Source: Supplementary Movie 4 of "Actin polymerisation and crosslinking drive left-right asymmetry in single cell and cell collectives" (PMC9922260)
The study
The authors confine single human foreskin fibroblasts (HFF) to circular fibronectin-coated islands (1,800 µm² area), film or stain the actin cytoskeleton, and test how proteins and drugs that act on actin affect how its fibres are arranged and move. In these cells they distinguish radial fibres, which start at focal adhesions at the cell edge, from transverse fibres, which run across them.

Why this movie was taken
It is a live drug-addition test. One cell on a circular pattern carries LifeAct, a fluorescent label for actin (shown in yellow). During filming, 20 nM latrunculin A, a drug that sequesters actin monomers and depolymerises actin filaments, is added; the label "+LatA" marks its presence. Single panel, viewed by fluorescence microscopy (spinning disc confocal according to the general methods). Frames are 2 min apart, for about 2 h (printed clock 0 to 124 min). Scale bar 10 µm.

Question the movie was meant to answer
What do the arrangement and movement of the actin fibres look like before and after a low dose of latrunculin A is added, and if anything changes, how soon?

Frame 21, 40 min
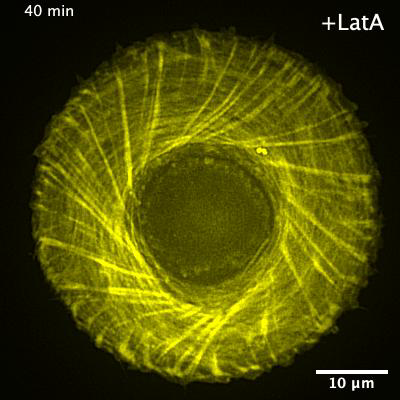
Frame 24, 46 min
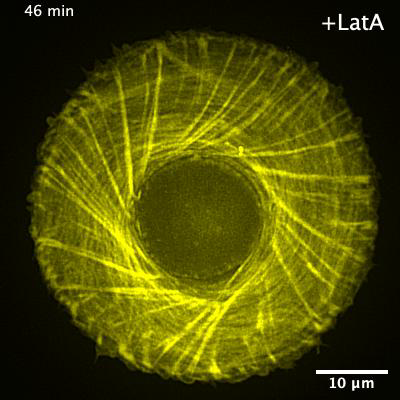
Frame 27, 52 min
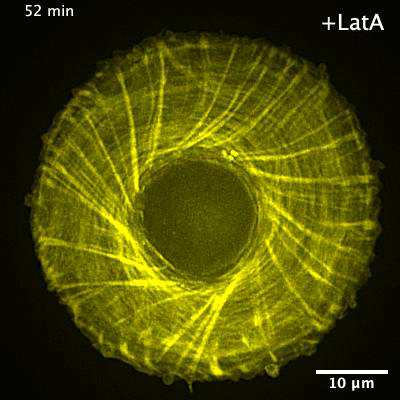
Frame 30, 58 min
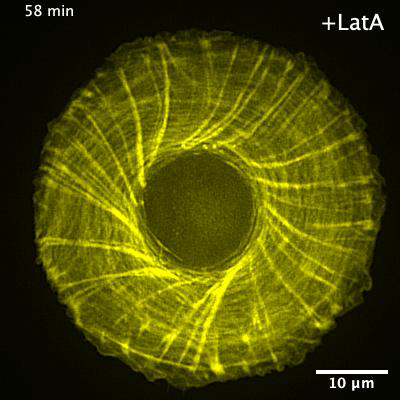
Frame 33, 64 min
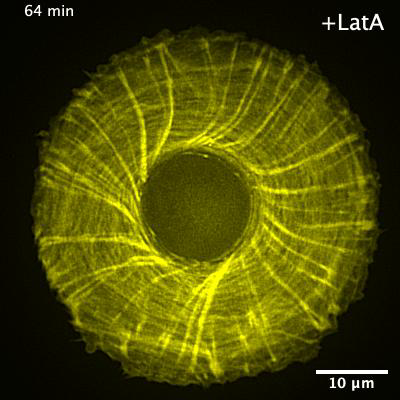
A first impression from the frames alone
The chiral actin array passes smoothly through the radial state and settles in the opposite handedness. Seen: radial fibres leaned counterclockwise by up to about 35° at 26-32 min. They then pivoted clockwise around anchored outer ends, were radial on average at about 68 min, and settled at 21-23° clockwise from about 92 min. Turning did not visibly pause at the radial state, and fibres stayed long and anchored. Inference: simple loss of chiral torque should relax the fibres toward radial and stop there. Carrying on past radial suggests that a torque of opposite sense was present or uncovered. The smaller final angle suggests the two states are not exact mirror images. This cell has no untreated control, so the drug as cause is not proven here.

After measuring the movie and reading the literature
Actin spiral flips handedness without pausing at radial
After a low dose of latrunculin A, the tilted actin fibres of one round fibroblast swung through the straight radial position without stopping and settled with the opposite twist, a reversal the source paper already reports and explains in part.

What is missing comes first: no filmed cell received vehicle, and the addition of latrunculin was filmed in two cells only. The movie shows a reversal; it cannot by itself show the cause or the mechanism.

In this one fibroblast the array does reverse. Before the drug the radial fibres leaned anticlockwise by about 22 degrees and were still tilting further. The lean peaked near 30 degrees, crossed zero near 70 minutes and held at about 26 degrees clockwise. Synthetic and mirrored images show the method reads sign and size correctly. The fibres did not rest at radial: turning was close to its fastest there, about 1.4-1.5 degrees per minute, and 12 of 12 sectors crossed once, between 63 and 79 minutes. Outer ends barely moved.

Two of two other cells filmed through a drug change also changed sign: an elliptical cell given latrunculin and a round cell on washout. The washout cell began to lose its tilt before the washout card, which weakens it as proof of cause. Four of four cells in constant conditions kept their handedness. In fixed populations a minority of latrunculin cells stay anticlockwise.

The inference of an opposite drive is reasonable, and the paper holds the stronger test: mDia1 loss leaves fibres near radial (+2.5 degrees), while latrunculin on top gives -16.5. Keratinocytes that stop at radial are likewise turned clockwise, in 12 of 40 cells. Whether the drive is torque on the fibres or a change in their layering is untested; the authors discuss both. Fast passage does not prove that radial is unstable. The claim that the two states are not mirror images fails: the difference vanishes against pre-drug frames and population means are close to mirror values.

The paper states this reversal for this movie and plots a zero crossing for the elliptical cell, so the core finding is the authors' own. What I did not find in print is the order within the cell. In two of two round cells filmed through a switch, the outer zone crossed radial first. In the main movie the lag was about 12 minutes and held at 9 of 9 settings; in the washout cell it was similar, but 2 of 9 intervals included zero. Simulated rigid pivoting gives no lag, and transport at the measured flow would give a longer one. A change starting near the adhesions would fit. It needs many cells, with vehicle.

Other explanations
(a) Loss of dextral torque with relaxation to radial. Against: fast at zero, ends at -26 deg; mDia1 loss alone rests at +2.5. 0.05.
(b) Spontaneous reversal or medium change. For: no vehicle movie; in Movie 5 tilt already falls from -23.5 (66 min) to -14.5 (90 min) before the washout card; a minority of LatA cells stay positive, including a second positive group in enucleated LatA cells, and a few controls are negative. Against: both untreated circular cells stayed positive for 9.5-14 h; LatA populations average sinistral. 0.06.
(c) Measurement artefact. Against: synthetic, mirror, pivot and 9-setting tests; 12 of 12 sectors cross. 0.01.
(d) Inward transport of new fibre with a new angle as sole cause of the edge-first order. Predicts about 17 min per 3.5 um step at about 0.2 um/min; observed 4.5 and 8.0. Sole cause 0.1, contributor likely.
(e) Rigid pivoting of straight fibres. It gives no lag in the synthetic test, so it does not explain the order, though the final tilt profile (about 33, 29, 20 deg) resembles nearly straight fibres.
(f) Radial is mechanically unstable. Not shown: gradual drug action toward a shifting preferred angle also gives a sigmoid.

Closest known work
Nearest: PMC9922260 (the source, opened): same reversal and dose, with zero crossing plotted for one ellipse cell. Left as new: only the kinetics of the circular cell (no slowing at zero) and the edge-first order.
PMC6432717 (opened, passages): keratinocyte actin stops at radial, and low LatA then makes it swirl clockwise in 12 of 40 cells; differs in cell type and no dextral starting state.
PMC10942803 (opened, passages): 10 nM LatA turns C2C12 group alignment from counterclockwise to clockwise; no live fibre crossing.
PMC12387757 (opened, passages): clockwise actomyosin ring in Caco-2 and a chiral-fluid model; notes weak actin inhibition reversed MDCK rotation bias.
Tee et al. 2015 (tilt model) was not opened and could hold related kinetics of tilting.

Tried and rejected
Smaller final angle as evidence of non-mirror states: rejected, depends on the reference chosen and is opposite in the ellipse cell. Pause hidden by averaging: not found in 4 quadrants or 12 sectors. Edge-first lag as an artefact of threshold, angle limit or perinuclear ring: not supported. Azimuthal flow as independent evidence: it turns clockwise from about 54 min but tracks the bright fibres, so it is not independent of tilt. Movie 5 as a clean drug-off test: weakened because tilt fell before the washout card. A first batch script returned no output and was rerun. Searches for the transverse-arc and formin-torque models found no matching open paper.

